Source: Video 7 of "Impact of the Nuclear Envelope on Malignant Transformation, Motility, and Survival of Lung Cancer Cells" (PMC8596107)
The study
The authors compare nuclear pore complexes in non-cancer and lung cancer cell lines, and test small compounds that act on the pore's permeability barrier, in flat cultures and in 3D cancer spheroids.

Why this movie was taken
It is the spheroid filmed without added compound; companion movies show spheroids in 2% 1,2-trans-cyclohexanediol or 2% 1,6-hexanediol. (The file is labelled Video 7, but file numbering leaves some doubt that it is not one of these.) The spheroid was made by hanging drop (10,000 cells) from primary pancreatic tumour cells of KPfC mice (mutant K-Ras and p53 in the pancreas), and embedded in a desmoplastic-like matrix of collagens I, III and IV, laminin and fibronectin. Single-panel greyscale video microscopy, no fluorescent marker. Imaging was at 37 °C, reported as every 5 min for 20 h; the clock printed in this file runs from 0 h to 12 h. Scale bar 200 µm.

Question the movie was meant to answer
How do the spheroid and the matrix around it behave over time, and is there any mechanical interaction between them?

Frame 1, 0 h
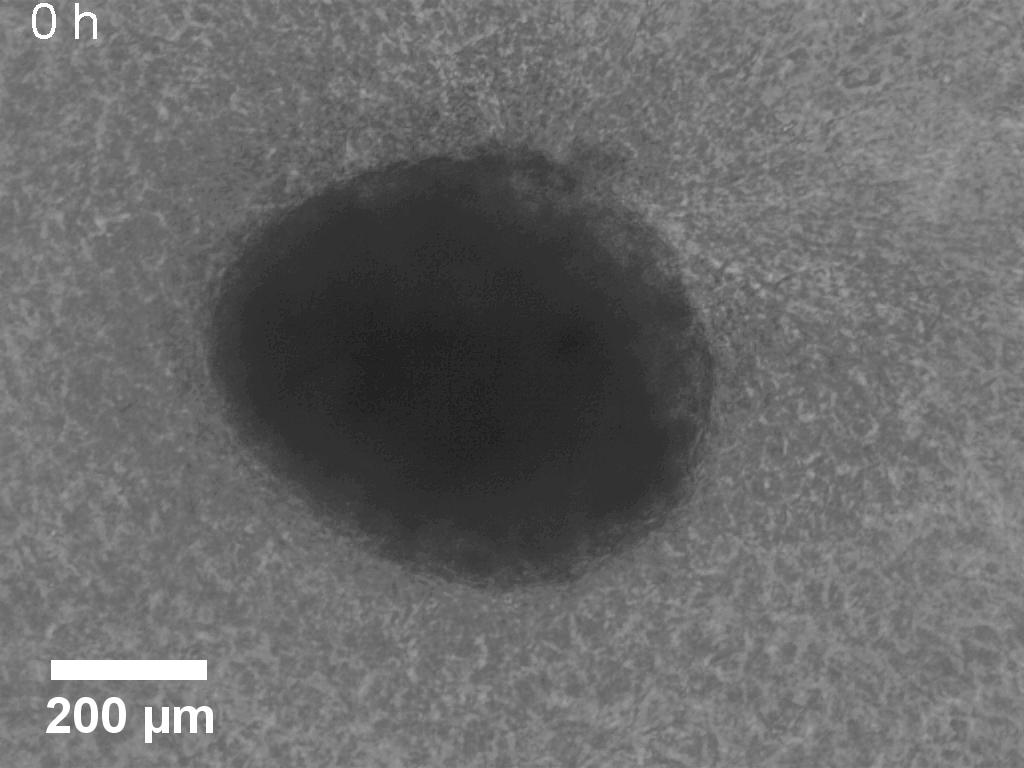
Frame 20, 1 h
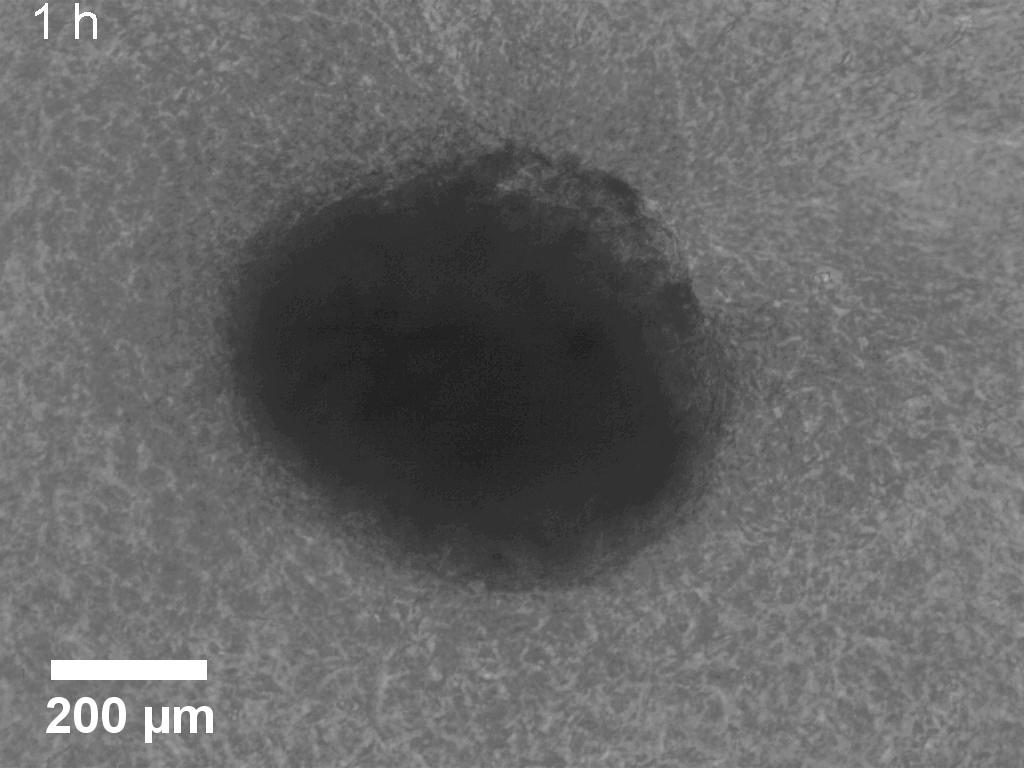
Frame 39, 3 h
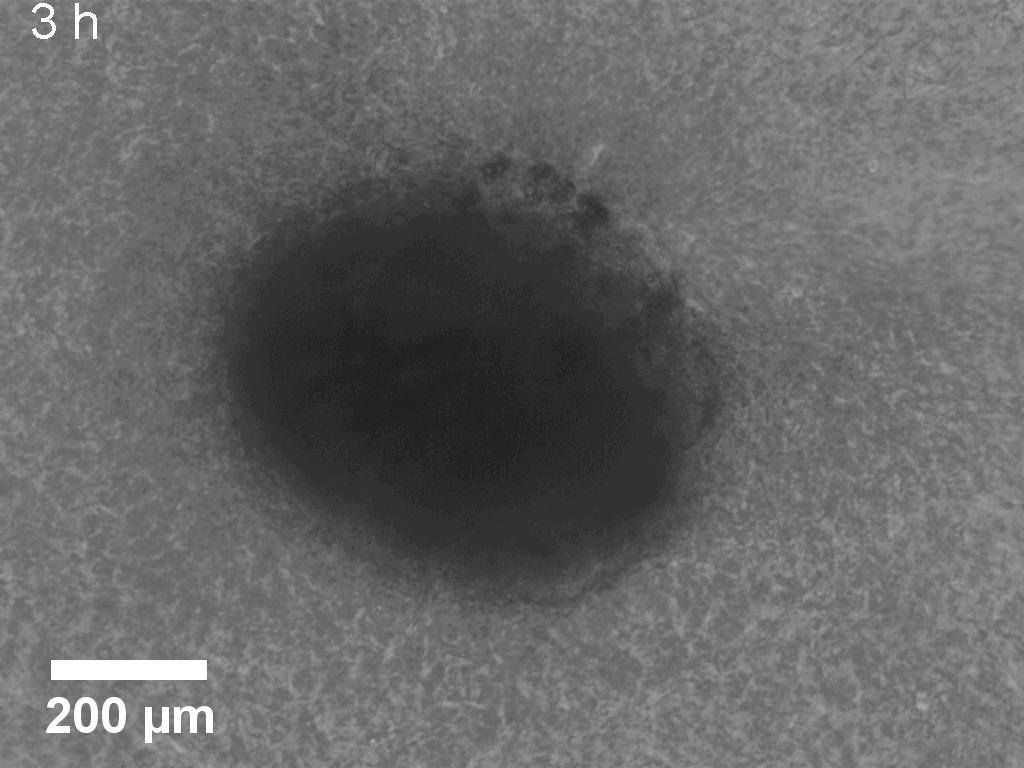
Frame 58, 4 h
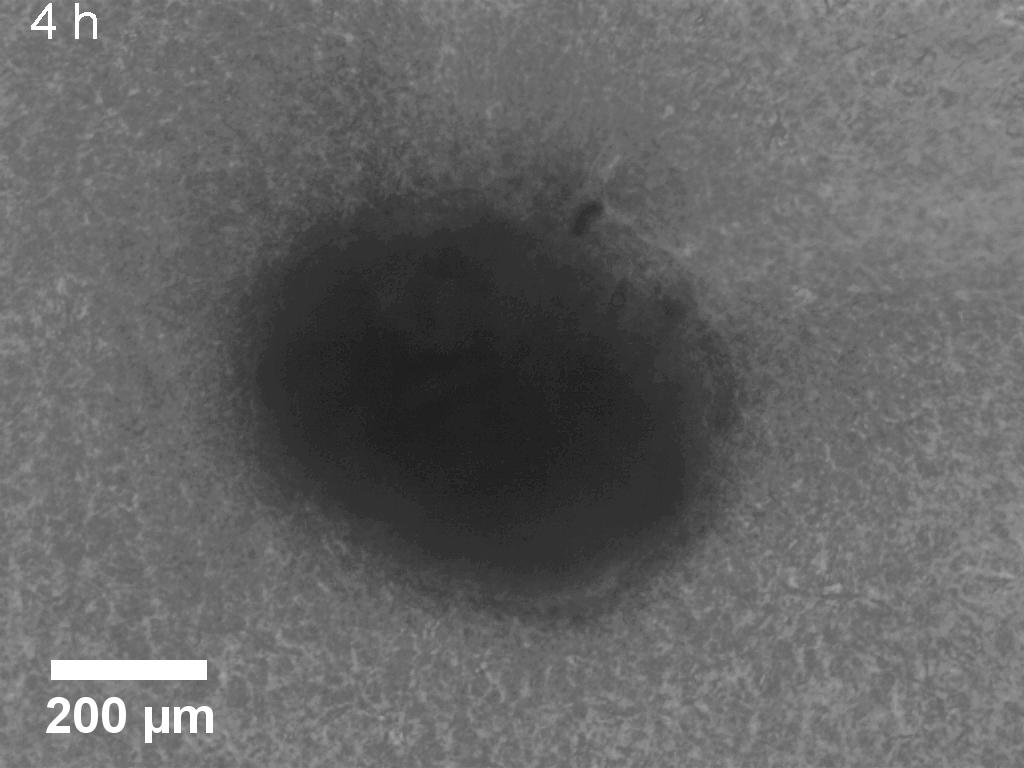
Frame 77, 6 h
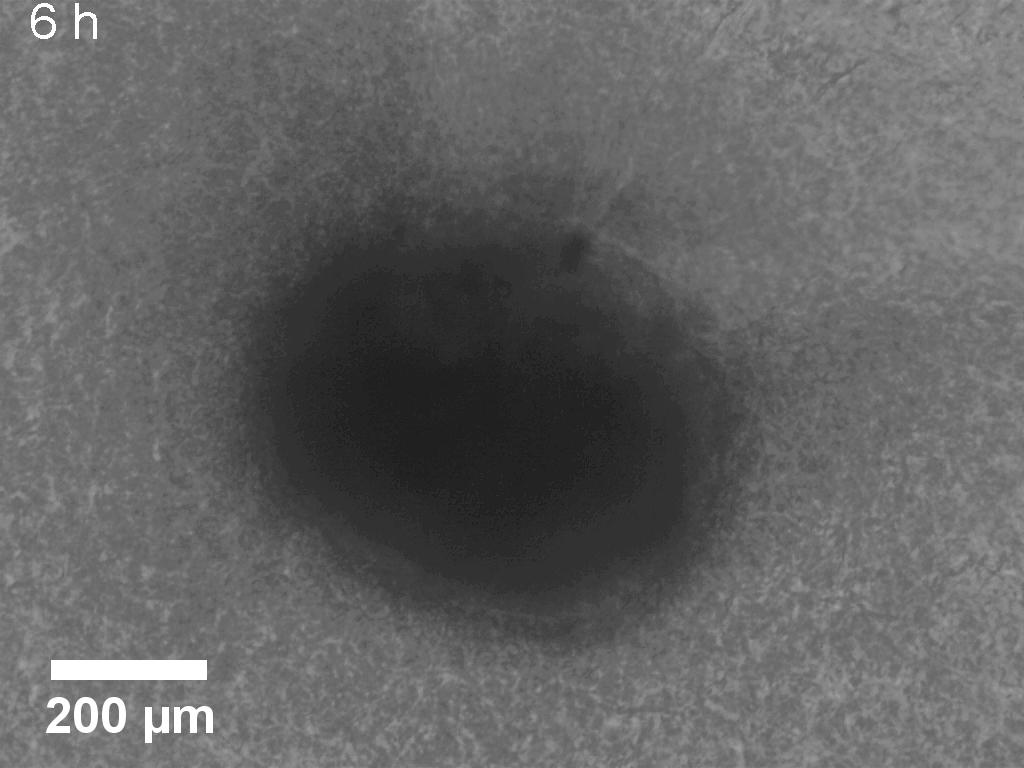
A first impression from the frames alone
The gel may be contracting roughly uniformly toward a point outside the field, not toward the spheroid. In several intervals, gel beyond the opposite margin moves away from its starting place in the same direction as the spheroid. At 9-12 h it moves roughly 20-35 µm, the spheroid about 35-50 µm, gel above the flank about 55-90 µm, and gel farther out moves even more over the whole film. Displacement thus increases steadily along one line. If the spheroid alone pulled on anchored gel, the gel ahead of it should move back toward it, unless common drift hides this. In a uniformly shrinking gel, every point sees its surroundings converge on it, so convergence alone does not identify the spheroid as the source. My summary leaned too readily on cell traction. The gel could be detaching, shrinking toward a fixed boundary, or being pulled by another cell mass out of view. Still companion gels argue against purely passive shrinkage, but the compounds could alter the gel.

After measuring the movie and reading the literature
Gel shrinks everywhere around the tumour spheroid, unevenly
In the one film of an untreated tumour ball, the visible gel shrinks in both in-plane directions almost everywhere and most strongly on one side of the ball, which is not the simple pull fading with distance that one would expect from the ball alone in a firmly held gel.

The movie asks whether a pancreatic tumour spheroid pulls on its gel. The first reader noticed displacement rising along one line and asked whether the gel was shrinking as a whole toward a point outside the field. The tests that would settle the cause (cell-free gel, fiducial on the plastic, whole-well view, blocked contractility, second untreated spheroid) cannot be run here.

The ordering is real. From 9 to 12 h gel ahead moved about 48-61 µm, the spheroid 64-90 µm and gel behind 127-154 µm. In the first two of four intervals, however, gel below did not follow the spheroid downward. No plate-fixed mark was found, so only relative motion counts. In the spheroid's frame 1263 of 1263 points move inward, at worst 85% in an interval if its motion is misjudged by 15 µm, and the inward movement rises with distance, or is nearly flat in two left-lower sectors.

A contracting ball in anchored elastic gel should stretch the gel radially, with movement largest at the rim; a synthetic source run through the same tracker did so. Here strain is compressive in both directions at 1052 of 1091 overlapping windows, as in the synthetic uniform shrink. An in-plane spheroid source predicts held-out patches worse than uniform strain in 4 of 4 intervals; a very deep one merely ties.

But uniform shrinkage is wrong too. Compression is three to seven times stronger at upper right than elsewhere. A broad off-centre contraction beats uniform strain in 4 of 4 intervals, and in 3 of 4 sits 270-350 µm up-right of the spheroid centre, near its loose flank; in the fourth its place is undetermined. A smooth uneven field fits better still. The 'point outside the field' moves with drift and lies inside it in two intervals.

The likely reading, inferred at about even odds, is cell-driven compaction of weakly held gel centred near the loose flank. Two of two treated companions show no shrinkage, which argues against passive shrinkage, though compounds might alter gel. An out-of-plane cell group, peeling and the spheroid alone remain open.

The paper says untreated spheroids pull on the matrix and calls the assay matrix traction, but plots only ATP; its supplement has no displacement map. Negative gel strain around spheroids is known, with decay from the rim in controls. What remains is a lopsided, non-decaying example in one movie, and a caution that convergence here does not by itself measure spheroid traction.

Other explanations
(1) Spheroid alone pulling on anchored gel, in the focal plane. For: all points converge on it in its own frame; companions still. Against: radial compression and no decay, opposite to the synthetic source; worse than uniform strain in 4 of 4 intervals (22.4, 30.3, 28.9, 40.1 µm). Counter-evidence: a spheroid-centred source allowed up to 2000 µm out of plane ties with uniform strain (15.6, 25.8, 22.8, 32.6 µm), but always at that depth limit, where it is nearly uniform strain. Adding an in-plane spheroid source to uniform strain gave an outward sign in 3 of 4 intervals and little or no gain. About 12%.
(2) A contractile cell group out of plane near the flank, or out of view to the upper right. For: the off-centre fits above; strongest compression at upper right or top in 4 of 4 intervals. Against: no mass visible in the crop; depth not measured. About 18%.
(3) Passive shrinkage or peeling. For: drift and jitter occur only in this movie. Against: treated gels do not shrink, though diols might alter gel. About 12%.
(4) Optical or tracking artefact. Against: uneven strain, still controls, synthetic warps recovered. Defocus grows, so movement in depth is not excluded. About 5%.
(5) Truly uniform contraction to a point outside the field: strain varies 3-7 fold; off-centre source beats it in 4 of 4; affine fixed point moves (584,552), (971,580), (830,1095), (667,835) px with drift, inside the field in 2 of 4. About 3%.

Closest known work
Nearest opened: PMC11069407 (passages): glioblastoma spheroids in collagen; far field contracted toward the spheroid and average gel strain negative, explained by surface tension, cell-matrix binding and poroelastic flow. Same: gel compaction around a spheroid. Differs: control strain there is strongest at the spheroid and decays.
PMC7192581 (passages): spheroid contraction of collagen; modelled deformation largest at the rim, exponent -2 to about -0.2, zero at a far boundary. Differs: here no fall with distance.
PMC7033545 (passages): closely similar protocol, pancreatic stellate spheroids; beads within 500 µm tracked, mean speed only.
PMC6702460, PMC10997730, PMC6650198 (search results only): whole-gel shrinkage by cells.
Left as new: only the measured non-decaying, lopsided two-way compaction in this one movie.

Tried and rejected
First tracking run gave no output; redone with re-estimated shifts. Plate fiducial by averaging movie halves: no convincing fixed pattern (correlation 0.08 fine, 0.23 coarse), so stage drift and sliding gel cannot be separated. Frame rotation did not follow jitter clearly (correlations -0.43 to +0.38). My first reading of the free second source as unstable was wrong: its position is consistent in 3 of 4 intervals, and rival 2 was raised. The claim that uniform strain beats a spheroid-centred source was narrowed to in-plane or shallow sources. Dark-mask centroid not used because a halo grows; interior windows scatter 10-30 µm. Area fractions 0.83-0.89 in a check count unfittable points as non-negative.

